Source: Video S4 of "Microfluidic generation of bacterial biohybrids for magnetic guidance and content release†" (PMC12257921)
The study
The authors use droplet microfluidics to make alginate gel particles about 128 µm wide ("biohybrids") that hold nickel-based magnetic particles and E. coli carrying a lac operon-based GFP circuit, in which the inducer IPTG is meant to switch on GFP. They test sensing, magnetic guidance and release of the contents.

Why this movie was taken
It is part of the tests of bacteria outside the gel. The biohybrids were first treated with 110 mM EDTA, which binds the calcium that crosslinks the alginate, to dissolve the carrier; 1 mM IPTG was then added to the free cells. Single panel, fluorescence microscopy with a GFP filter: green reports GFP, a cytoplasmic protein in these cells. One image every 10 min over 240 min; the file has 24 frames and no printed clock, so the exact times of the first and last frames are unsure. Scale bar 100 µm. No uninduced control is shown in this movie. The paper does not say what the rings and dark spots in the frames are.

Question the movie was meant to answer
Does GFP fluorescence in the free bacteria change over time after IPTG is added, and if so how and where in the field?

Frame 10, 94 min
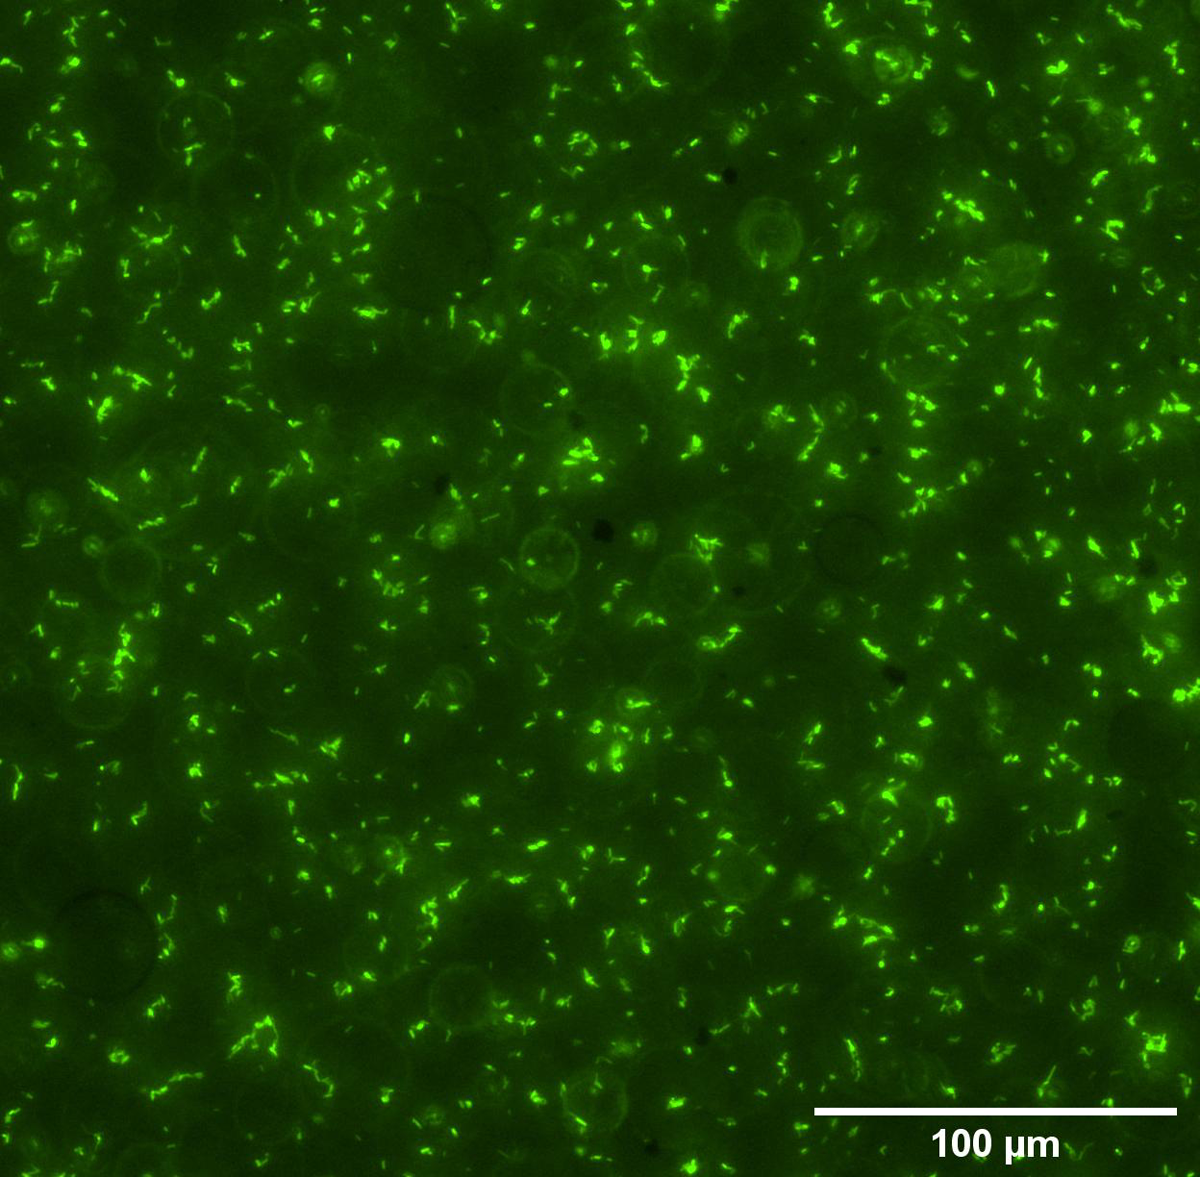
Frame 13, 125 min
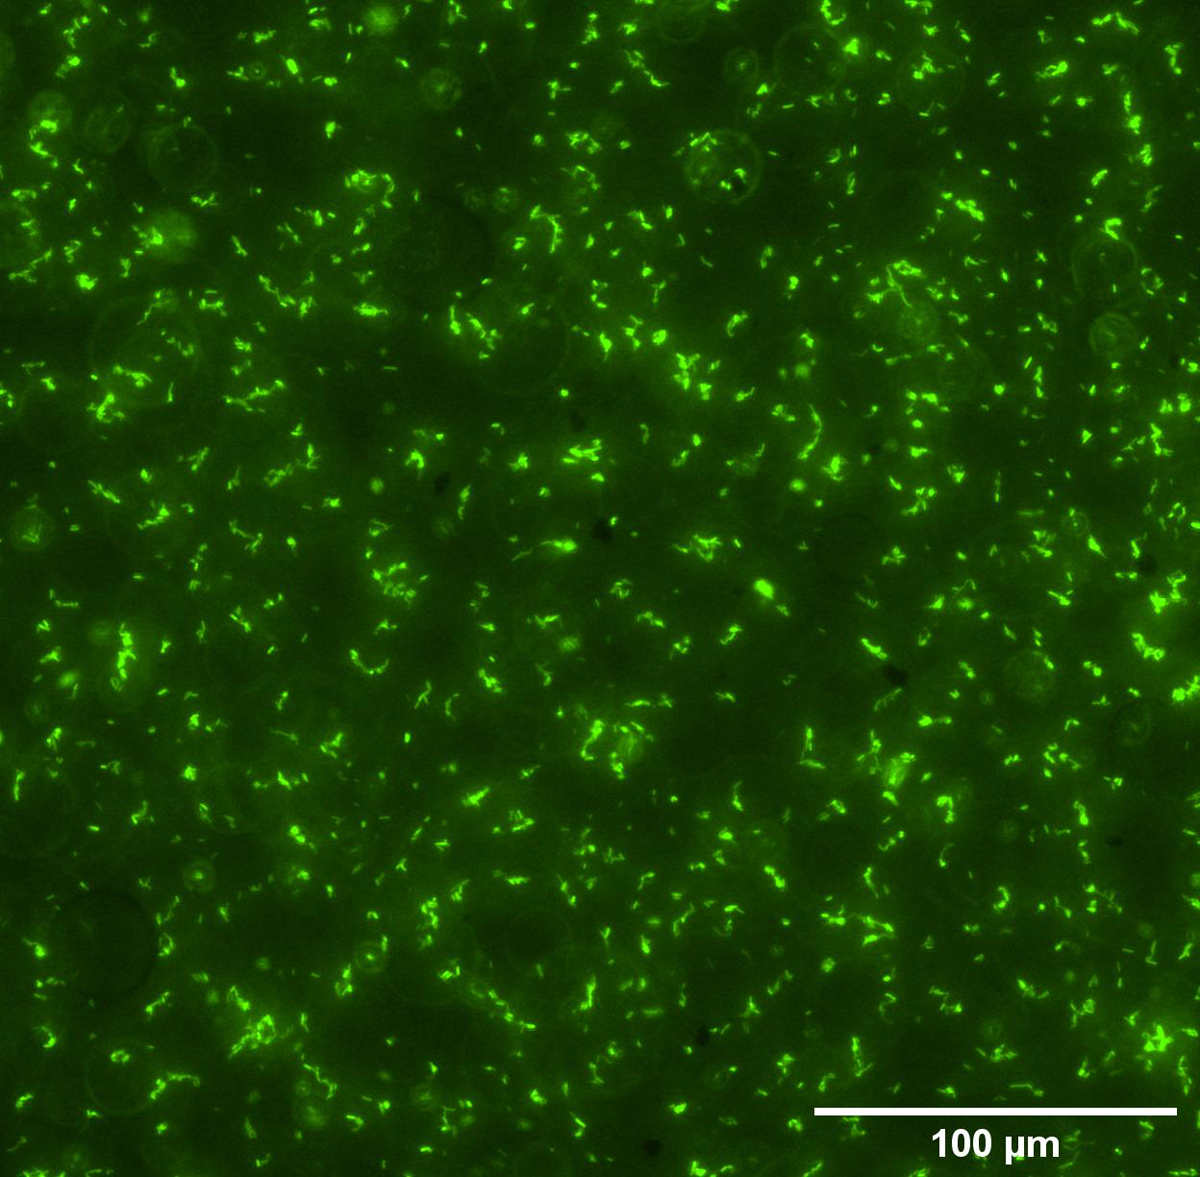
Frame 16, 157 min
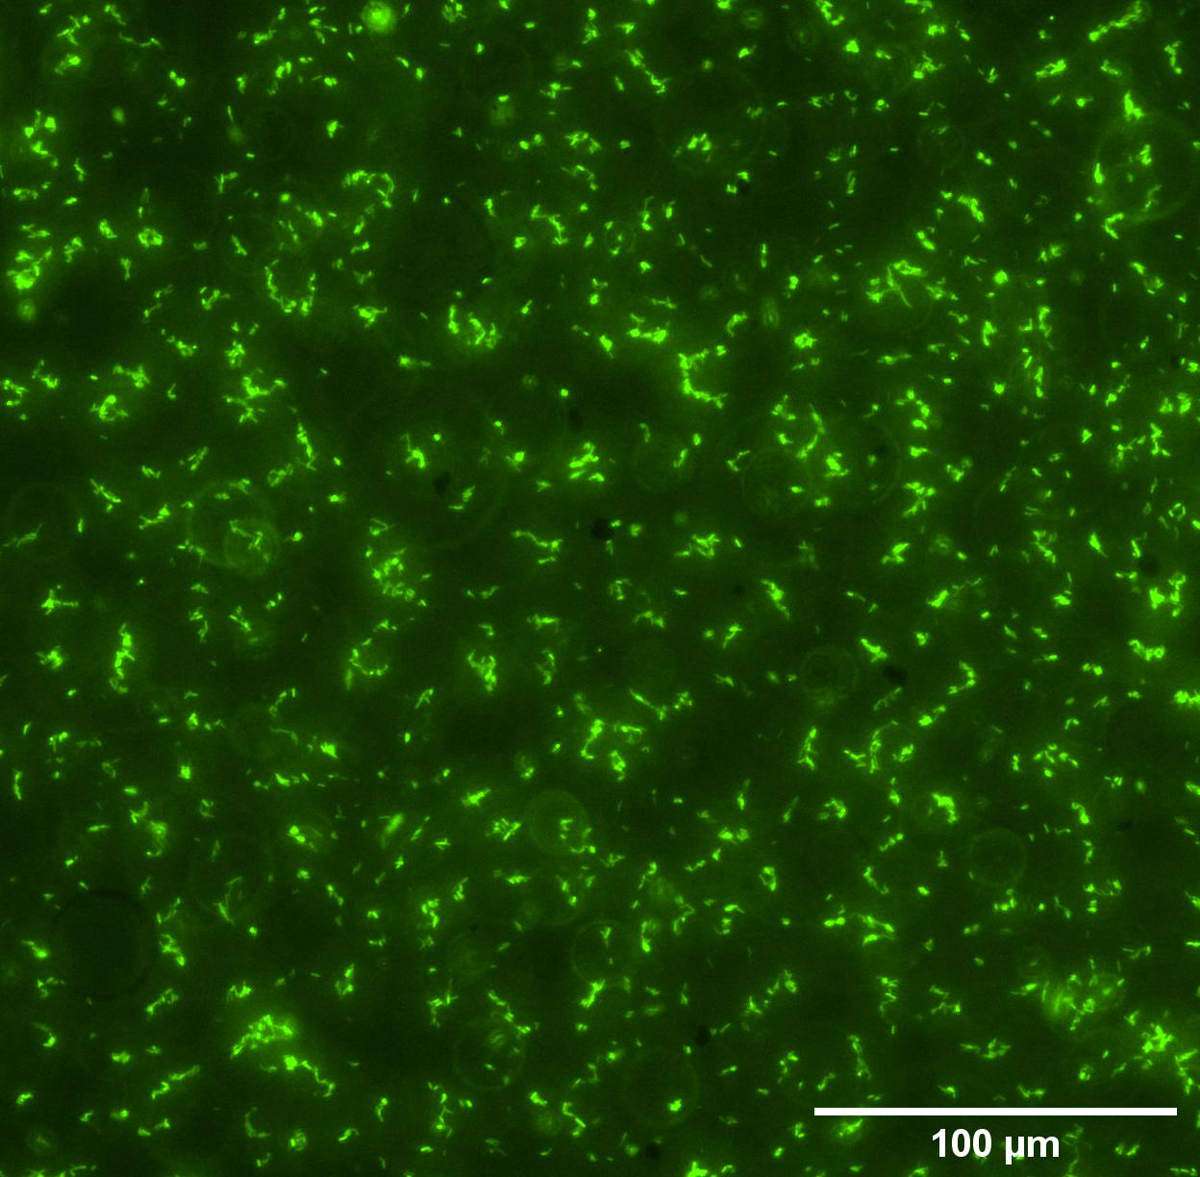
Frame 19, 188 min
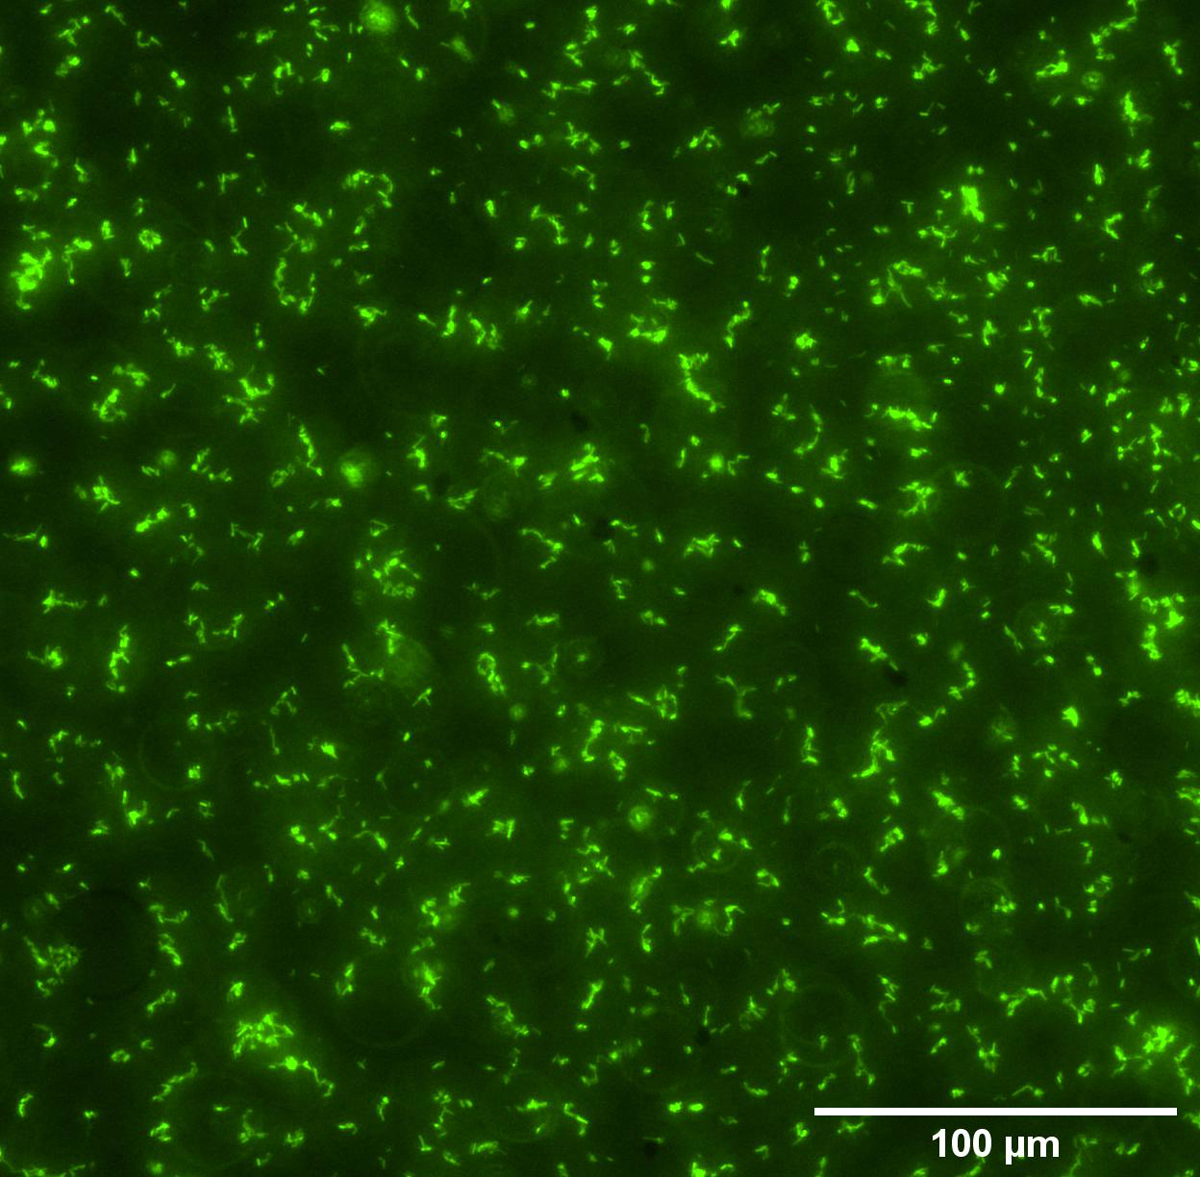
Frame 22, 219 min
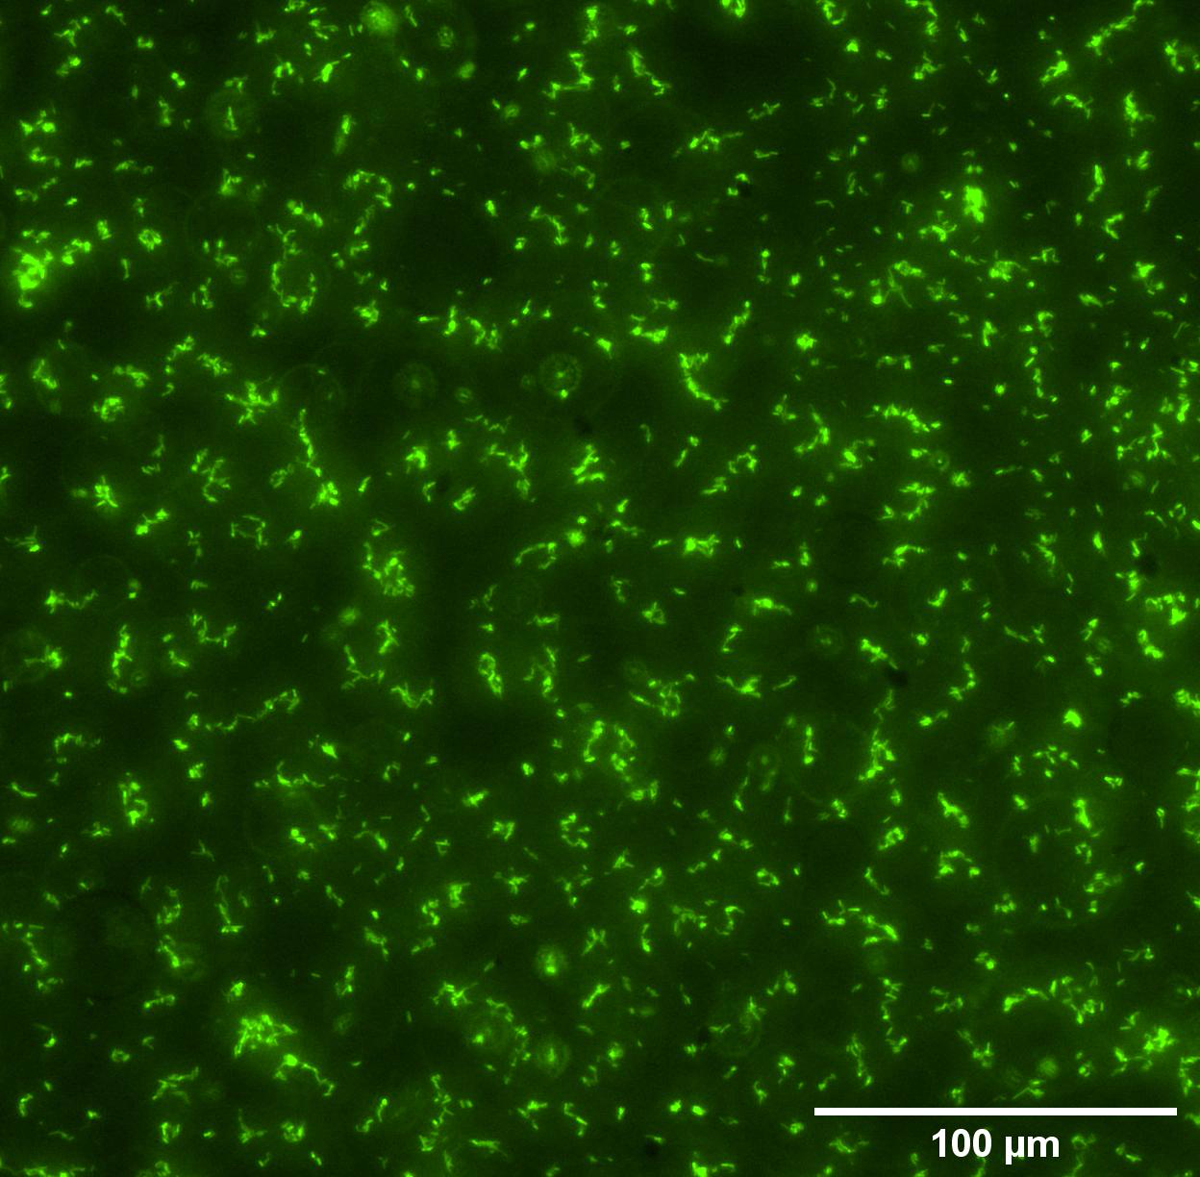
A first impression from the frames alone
Single cells settle mainly first, and ready-made aggregates mainly later, the reverse of simple settling. Frames: before about 63 min most arrivals are single rods or small groups. From about 73 min blurred clumps increasingly give way to sharp chains and knots, and this continues to 240 min. Established: from one well-mixed suspension, larger dense bodies should settle faster than single cells. Inference: the late clumps probably did not exist in the same layer at the start. They may have formed in suspension over time (sticking or growth), been released late from incompletely dissolved gel, started higher up, or been slowed by light, hydrated alginate. A few clumps land by 10 min, so the order is a trend. The earlier notes describe the landings but not this paradox.

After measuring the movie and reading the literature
Bacterial clumps do not mainly arrive late
In this one movie, clumps of E. coli freed from a dissolved gel reach the imaged surface from the first tens of minutes and form no larger a share of arrivals later (47 of 366 early, 17 of 179 late), so the proposed "single cells first, clumps later" order is not seen.

After the gel carriers are dissolved, E. coli rain onto the imaged plane for four hours. The first reader thought single cells came first and ready-made clumps later, reversing simple settling. I asked how large each newcomer is when it first appears. Depth, a second field and an uninduced control are missing, so the origin of clumps cannot be tested.

By eye the order already fails. At frames 2-5 (about 10-42 min) the right half carries sharp branched groups, short chains and bent filaments, with blurred bright bodies above. Figure 2e also shows branched groups at its 0 min.

Counting agrees. With existing material subtracted and slides removed, 47 of 366 newcomers in frames 3-7 exceeded 8 um2, against 17 of 179 in frames 18-23 (p 0.32); above 12 um2 it was 14 and 4 (p 0.45). Mean size went from 4.79 to 4.09 um2. Six settings, one scaled to each frame's brightness, showed no late rise. Randomly placed clump outlines were still scored as large in 64-88% of trials at frame 23 against 89-98% at frame 4; after correction the shares above 8 um2 were 13.9% and 12.3%, and no bootstrap reached a twofold late enrichment. The first reader's own refuting condition, a constant arrival-size distribution, is met within these limits.

Evidence the other way: a crude count of isolated newcomers rose from 4 of 267 to 8 of 48 above 10 um2. In the gallery of its late large hits about 3 of 10 looked like fresh landings; the rest were settled groups that slid, re-formed or grew by additions (unblinded). Clumps landing preferentially on old groups would be undersized by my method.

What does change is the surface. Components above 20 um2 rise from 1.3% to 16.4% of covered area between frames 7 and 24, and random placement brackets this only if blur is allowed for. Small early arrivals enlarge modestly in place, median 2.99 to 3.76 um2 over 120 min (n 203); growth is not excluded.

A few compact clumps do land late, as between frames 19 and 20. They are real but not a trend. My inference is ordinary settling of a mixture followed by accretion, both known routes to surface groups. A faster loss of large bodies, as gravity would give, is only suggested. The paper's text, Figure 2, Figure S9 and supplement text do not discuss arrival order, and none of four other movies opened can test it. The claim covers this one field only.

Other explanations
1. Clumps form in the liquid during the movie. About 12%. For: late compact clumps, crude count. Against: clump share not rising in 1,034 events; large blurred bodies not increasing.
2. Growth and division before landing. About 5% as a cause of larger arrivals. Against: arrivals do not enlarge. In 203 small early arrivals followed in place, median area was 2.99, then 3.38 um2 at 60 min and 3.76 at 120 min, with accretion and brightening included. For: the upper tail of those does enlarge, and gel-held cells grow over 12-18 h (Figs S7, S8 captions), so growth is not excluded.
3. Late release from incompletely dissolved gel. About 5%; the liquid above the plane was not imaged. The text says dissolution takes seconds.
4. Brightening under a fixed threshold. Peak contrast of settled objects rises from about 71 to 95-107, so it adds to the visual impression, but a threshold scaled to each frame gives the same result.
5. Method blind to late clumps. Tested by random injection; too small to hide a twofold reversal under random landing. Not tested for preferential landing on old groups.

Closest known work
PMC6605025 (opened, passages), nearest: review of autoaggregation. Same: surface groups arise by recruiting cells from suspension or by settling of ready-made clumps, possibly both. Differs: general account and tube assays, no record of arrival size against time. Nothing new is left to claim beyond one movie's arrival counts.
PMC9243289 (opened, passages): polymers drive reversible clumping of bacteria; PEG and P. aeruginosa polysaccharides, not cells freed from gel.
PMC11427687 (opened, one passage): E. coli clumps triggered by lysis; clumps allowed to settle a few minutes before imaging.
PMC7595111 (abstract only): microcolonies released from pectinate beads; other organism and growth stage.

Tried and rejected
Isolated-arrival count: apparent late rise (4 of 267 to 8 of 48), not used as the main measure because most late large hits in its gallery were rearranged settled groups. A stricter isolated count went the opposite way (23 large early, 1 late) but is biased by crowding and is not used either. Whole-frame object size rises but mixes accretion and brightening with landing. First slide-filtered run returned nothing and was redone. Random-placement null depends on a one-pixel blur allowance, so no claim. Searches for depletion clumping in E. coli and differential settling gave no closer case. My earlier wording that large arrivals clearly decline faster than small ones is withdrawn to "suggested".

